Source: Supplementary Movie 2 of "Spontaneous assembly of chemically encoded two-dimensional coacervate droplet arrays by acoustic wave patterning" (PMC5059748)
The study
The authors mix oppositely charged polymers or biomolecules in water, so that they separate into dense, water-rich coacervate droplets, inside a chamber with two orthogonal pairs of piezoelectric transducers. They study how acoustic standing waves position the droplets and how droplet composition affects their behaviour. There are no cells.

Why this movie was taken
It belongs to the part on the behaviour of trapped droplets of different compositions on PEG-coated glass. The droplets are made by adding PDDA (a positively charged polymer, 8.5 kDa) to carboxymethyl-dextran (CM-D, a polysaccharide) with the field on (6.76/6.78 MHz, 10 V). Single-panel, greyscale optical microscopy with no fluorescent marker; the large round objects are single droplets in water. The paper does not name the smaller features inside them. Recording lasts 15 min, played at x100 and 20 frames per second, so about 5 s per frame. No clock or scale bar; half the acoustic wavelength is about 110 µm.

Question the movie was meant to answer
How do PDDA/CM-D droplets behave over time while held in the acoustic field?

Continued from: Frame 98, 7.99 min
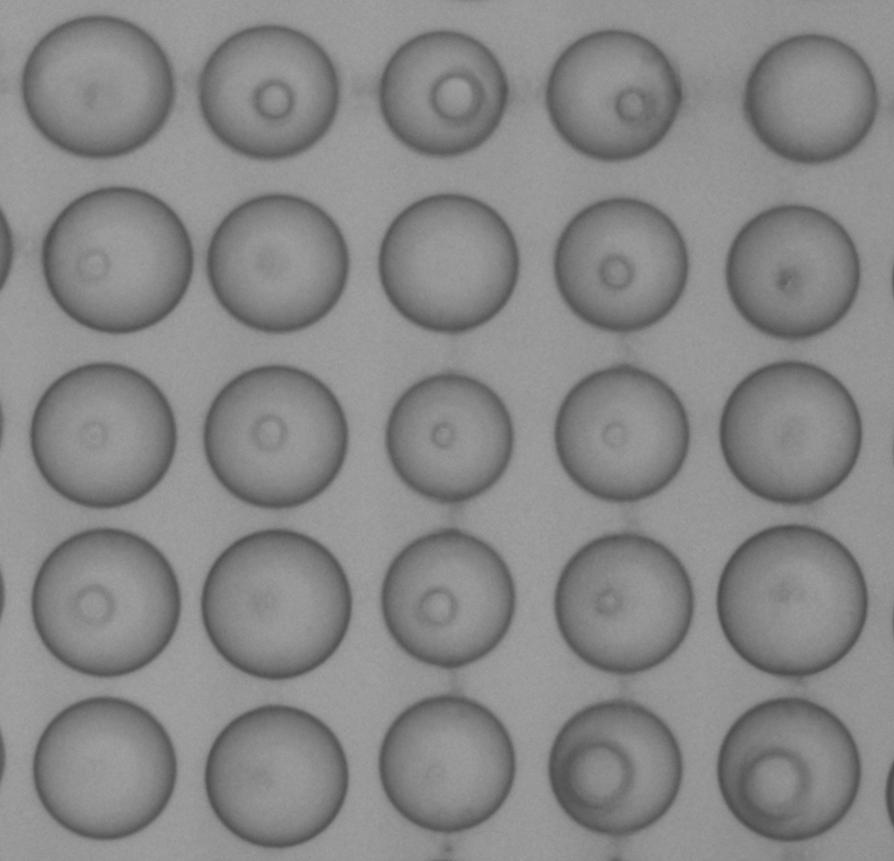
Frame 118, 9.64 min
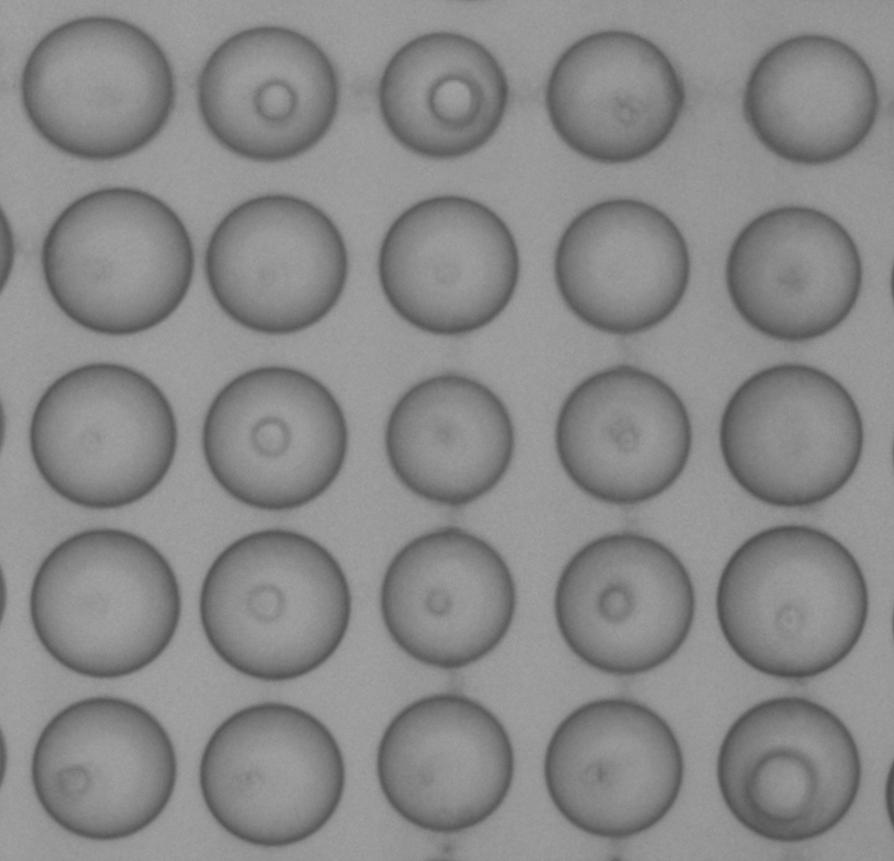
The largest fusion so far gives clear evidence that these satellites are coacervate rather than escaping water. The bottom row's fourth satellite, about half the host's diameter, lies near the host's edge at 8.24 min and is gone by 8.41, leaving fine debris. The host widens by about 3% in that step and is about 3.5% wider by 9.64 min. A sphere as wide as the ring would add 4 to 5%, so the ring's dark rim probably overstates the satellite. Its right-hand neighbour, still carrying an unmerged satellite just as large, keeps its width, so a focus or scale change is an unlikely cause. An escaping water pocket should shrink the host instead.

That trap restarts quickly, with a small ring that enlarges by 8.82 min and is lost 5 s later, leaving bodies and a speck since, so some material remains.

Supply looks uneven: most of the second row stays nearly clear after losing rings by 8.82 min, whereas the fourth row's second and fourth droplets build new ones. The middle row's second satellite persists, so film rupture still looks variable. The lattice holds.

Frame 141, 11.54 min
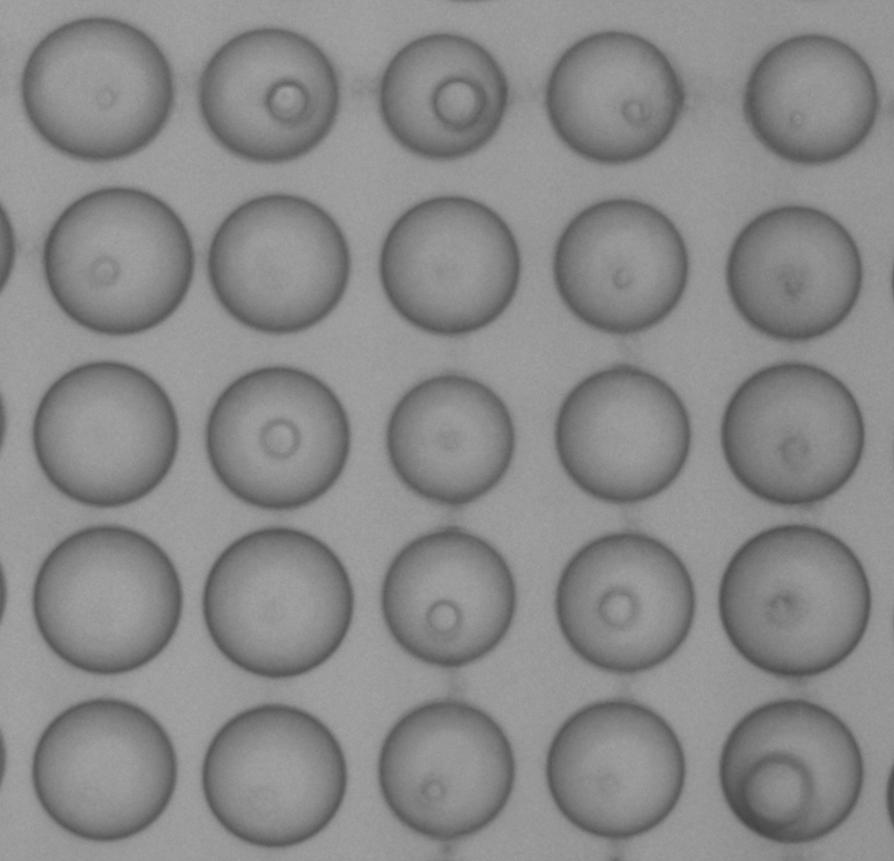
Supply is becoming more uneven, and satellites mostly grow where coacervate haze runs along the nodal lines. In the hazy third and fourth columns, the fourth row's satellites both enlarge without merging. Above them, the middle row's third ring fuses or escapes by 10.88 min, and its fourth builds and loses two, one by 10.55 and a fainter one by 11.54.

Away from visible haze, the fourth row's first two droplets are clear from 10.30 min onward, and the bottom row's first stays clear after losing its ring by then. This pattern favours outside supply over internal water pockets. Depletion is still incomplete: the second row's first droplet gains a small ring.

The middle row's second satellite stays the same size for nearly two minutes, probably unfed but kept apart by a stable water film. The bottom row's last satellite has moved against its host's edge, where its left neighbour's sat before vanishing, yet has not fused, and host width is unchanged. These losses involve satellites too small to test host widening. The lattice holds.

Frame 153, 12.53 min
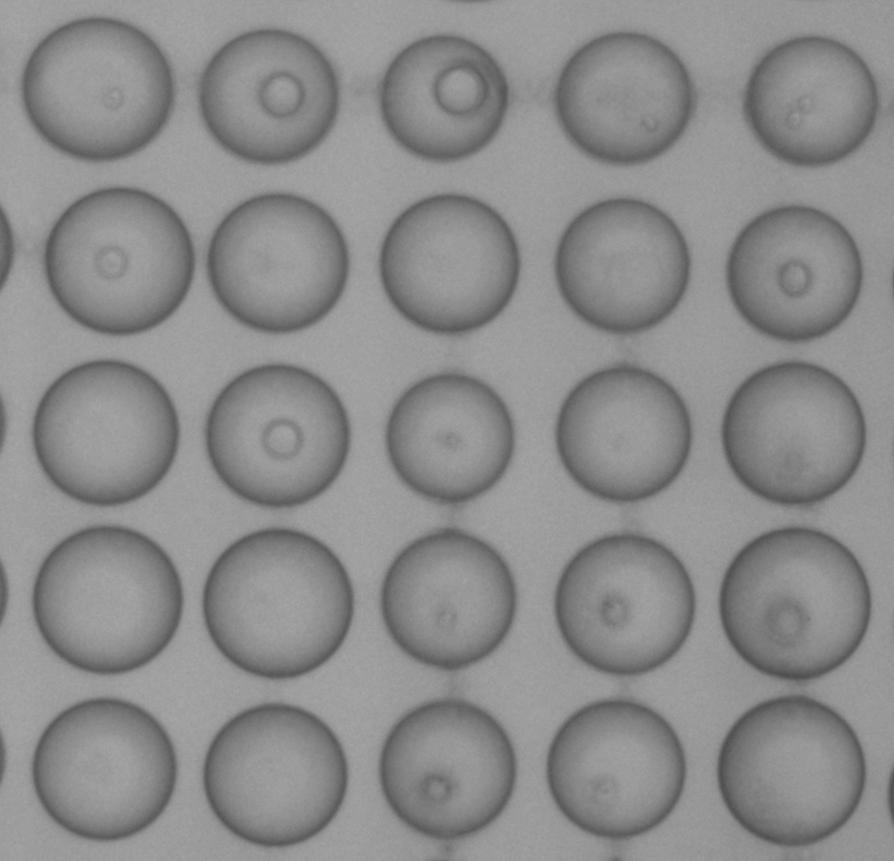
The test set up earlier has now repeated: another host swells as its large satellite disappears, strengthening the case for coacervate fusion over escaping water. The bottom row's last satellite, about half its host's diameter and lying against its edge, vanishes between 11.62 and 11.70 min. The host widens by nearly 3% in that step and by about 3.5% by 12.53 min, although it had kept its width for several minutes while the satellite enlarged. Most neighbours that lost nothing large keep their size. Small bodies then regather there, forming a ring by 12.36 min that is gone by 12.53.

The top row's fourth droplet loses the small tip on its haze-facing edge at 12.45 min, jumps about 6 µm that way and widens by about 1%, probably because it absorbed coacervate from the nodal line.

Along the hazy columns, the fourth row's third and fourth satellites both go by 12.03 min, the fourth's host gaining about 0.6%; its trap rebuilds from a diffuse patch within half a minute. The middle row's second satellite still resists fusion, as do the top row's second and third, although the third lies close to its host's edge, so edge contact alone is probably not enough. The lattice holds.

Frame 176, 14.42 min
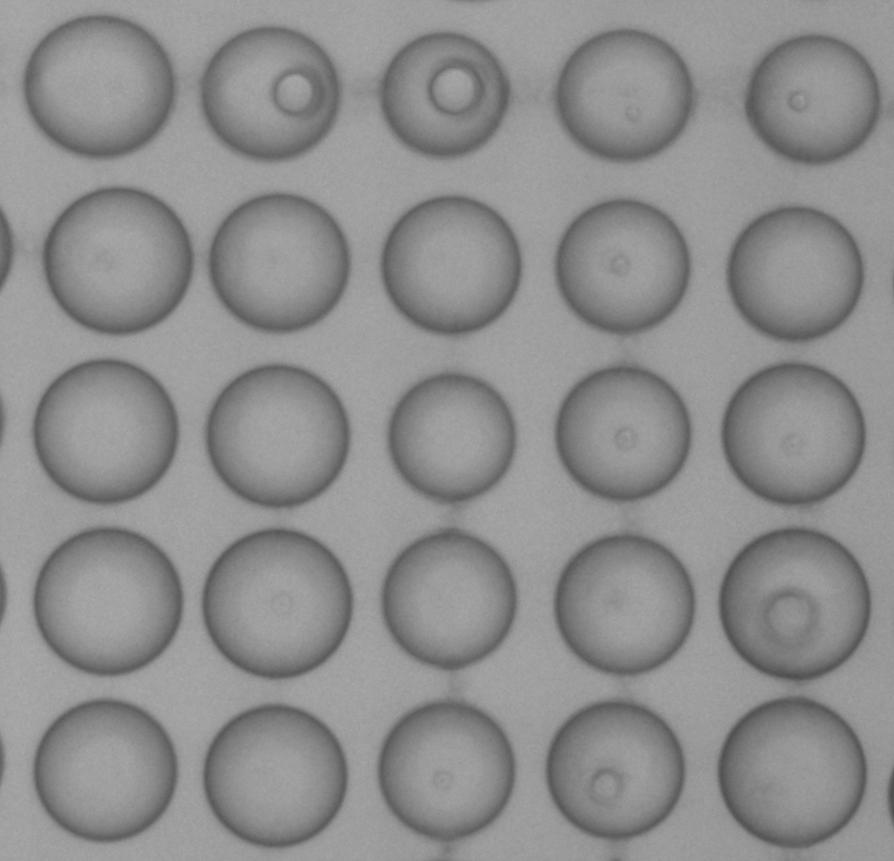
The array is still cycling near the end of the recording, because the field probably keeps hosts apart while fusion continues within each trap. The middle row's second satellite, unfused for about seven minutes, finally goes between 13.60 and 13.68 min without first growing or reaching the edge. This fits rupture of a long-lived water film. Its host gains only about 0.3%, close to the measurement limit, so this loss alone cannot rule out an escaping water pocket.

The bottom row's third loses a ring at 13.60 min and widens by about 0.6%. The second row's first and last rings go by 14.09 min and the fourth row's fourth by 14.42, with smaller gains. The fourth row's last satellite enlarges, drifts close to its host's edge by 13.27 min, then moves back inward unfused, so approaching the edge does not commit it to fusion; streaming or the field may be moving it.

Most left-hand hosts are now clear and no longer widening, suggesting that little fine material reaches them. Supply has not stopped, however: the fourth row's first briefly shows a small body near 14.26 min, and the bottom row's fourth builds a new ring from 13.85 min. The lattice holds.

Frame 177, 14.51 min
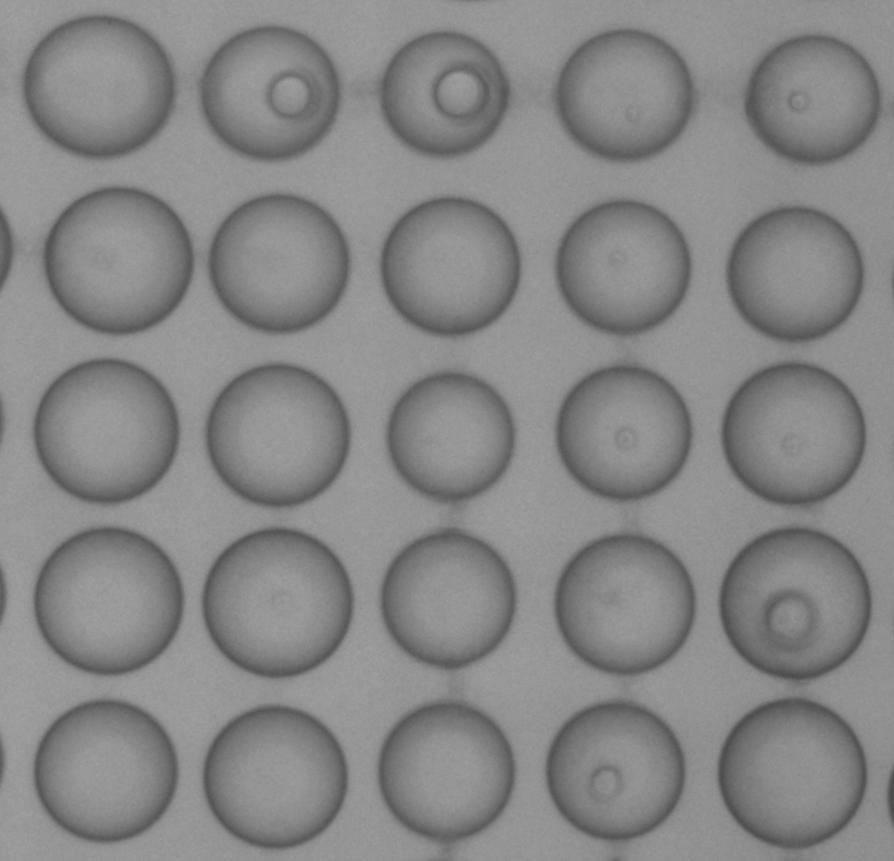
Small satellites are still being lost within a single frame interval of about 5 s, while larger ones persist, so size still does not set the order of fusion. The bottom row's third droplet loses its small ring, and the second row's fourth now carries a smaller, fainter body slightly displaced from its previous one. That could be a fresh body after a merger, or a remnant of an incomplete one; a single step cannot tell. These bodies are far too small to widen their hosts measurably, so they do not test fusion against escaping water.

The top row's two long-lived satellites remain unfused yet mobile: the second moves inward and the third toward its host's edge, while both hosts stay still. This makes pinning to the glass unlikely and fits a water film still separating them from their hosts, with local streaming probably moving them. The left-hand hosts stay mostly clear, and the lattice holds.

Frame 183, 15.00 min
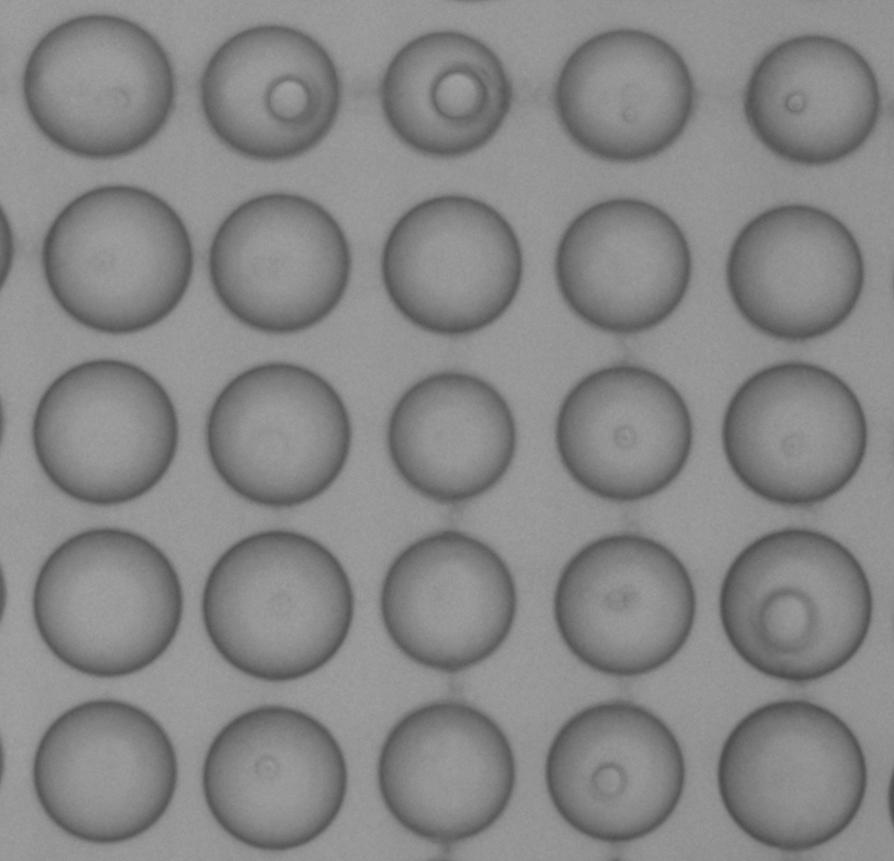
The fine phase is not used up even after 15 minutes, although it now reaches the traps only in small amounts and the hosts have stopped widening measurably. In the bottom row, the second droplet shows a faint trace at 14.84 min and a distinct ring by 14.92, while the first carries a faint ring only at 14.92 and the third one only at 14.67. New faint bodies also appear in the top row's first droplet and the middle row's second by 15.00. Several of these sites lack visible haze, and the middle row's body is broad and blurred as an out-of-focus droplet would be, so fine coacervate probably arrives from another depth.

The fourth row's last satellite enlarges to roughly 0.4 of its host's diameter without fusing, probably by absorbing smaller bodies. Beside it, loose bodies briefly form a ring at 14.84 min, then look diffuse and clustered again. The top row's two large satellites still resist fusion.

Overall, the field has probably kept hosts separate and near their sites while their contents keep turning over. Hosts have widened repeatedly as satellites vanished, so coacervate fusion is the better explanation, but the smallest bodies remain unidentified.

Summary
There are no cells here. Oppositely charged PDDA and carboxymethyl-dextran pair into a dense, water-rich liquid. Crossed sound waves probably push this liquid to pressure minima, leaving about one host droplet per site from 0.00 min. Interfacial tension keeps the hosts round, and the gaps between them prevent neighbours from fusing. The lattice holds to 15.00 min, although the lower two rows creep by about 2 to 8 µm and two top-row hosts jump about 6 µm, one as it absorbs a neighbouring body (2.14 min) and one probably absorbing material at its edge (12.45 min).

Within the traps, fine bodies gather and fuse stepwise into a satellite seen over or inside the host, while other satellites seem to come into focus ready-made. They then disappear within about 5 s, out of step between traps. Some are replaced within seconds; others last for minutes. Across 59 clear losses the host was wider afterwards every time, typically by 0.6% against about 0.1% noise, and larger satellites gave larger gains: about 3% for the two biggest (8.41 and 11.70 min). Fusion of coacervate therefore explains the losses; escaping water would shrink hosts. Mean host width rises by about 2.8% in the first 6.4 min but only about 0.5% afterwards, so supply dwindles, yet new bodies still form at 15.00 min.

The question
The movie answers most of it. It clearly shows that PDDA/CM-D hosts remain separate, round and near their sites for 15 min: the same array is present at 0.00, 7.01 and 15.00 min. It also clearly shows that their contents do not stay uniform, because satellites repeatedly form and vanish, and that hosts grow by absorbing them. Unlabelled, single-plane images cannot show whether the bodies lie above or below a host, and the very smallest give no measurable widening, so they remain unidentified. Without a field-off period, the movie cannot show how much of the stability depends on the field. In later acoustic arrays with the same spacing, PDDA/ATP droplets were reported to bind strongly to PEGylated glass [PMC6658542], so adhesion may contribute here too, although the jumps show that these hosts are not rigidly fixed.

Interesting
First, satellites of similar size fuse at very different times. The top row's fourth loses one nearly half its host's width at 5.85 min after about a minute and a half, whereas the third has carried one that reaches that relative size since about 4.4 min and still holds it at 15.00 min. A water film or surface charge may delay fusion. I am sure of the spread but only moderately sure of the cause. Varying salt while measuring lifetimes would test it.

Second, hosts grow unevenly from 0.00 to 15.00 min: the top row's fourth widens by about 8%, most right-column hosts by 5 to 6%, and the middle row's second and fourth row's first hardly at all. Uneven supply is likely, although flattening or swelling could contribute. The gains are also less than half of what spheres as wide as the rings would give, probably because the dark rims overstate satellite size. Labelled CM-D and confocal volumes would resolve both.

Third, satellites often reform at the same off-centre spot, and the fourth row's last moves toward its host's edge and back. Acoustic streaming or the field may collect and move them. I am fairly sure of the recurrence but less sure of the mechanism. Tracer beads, stepped voltage and a field-off period would test it.

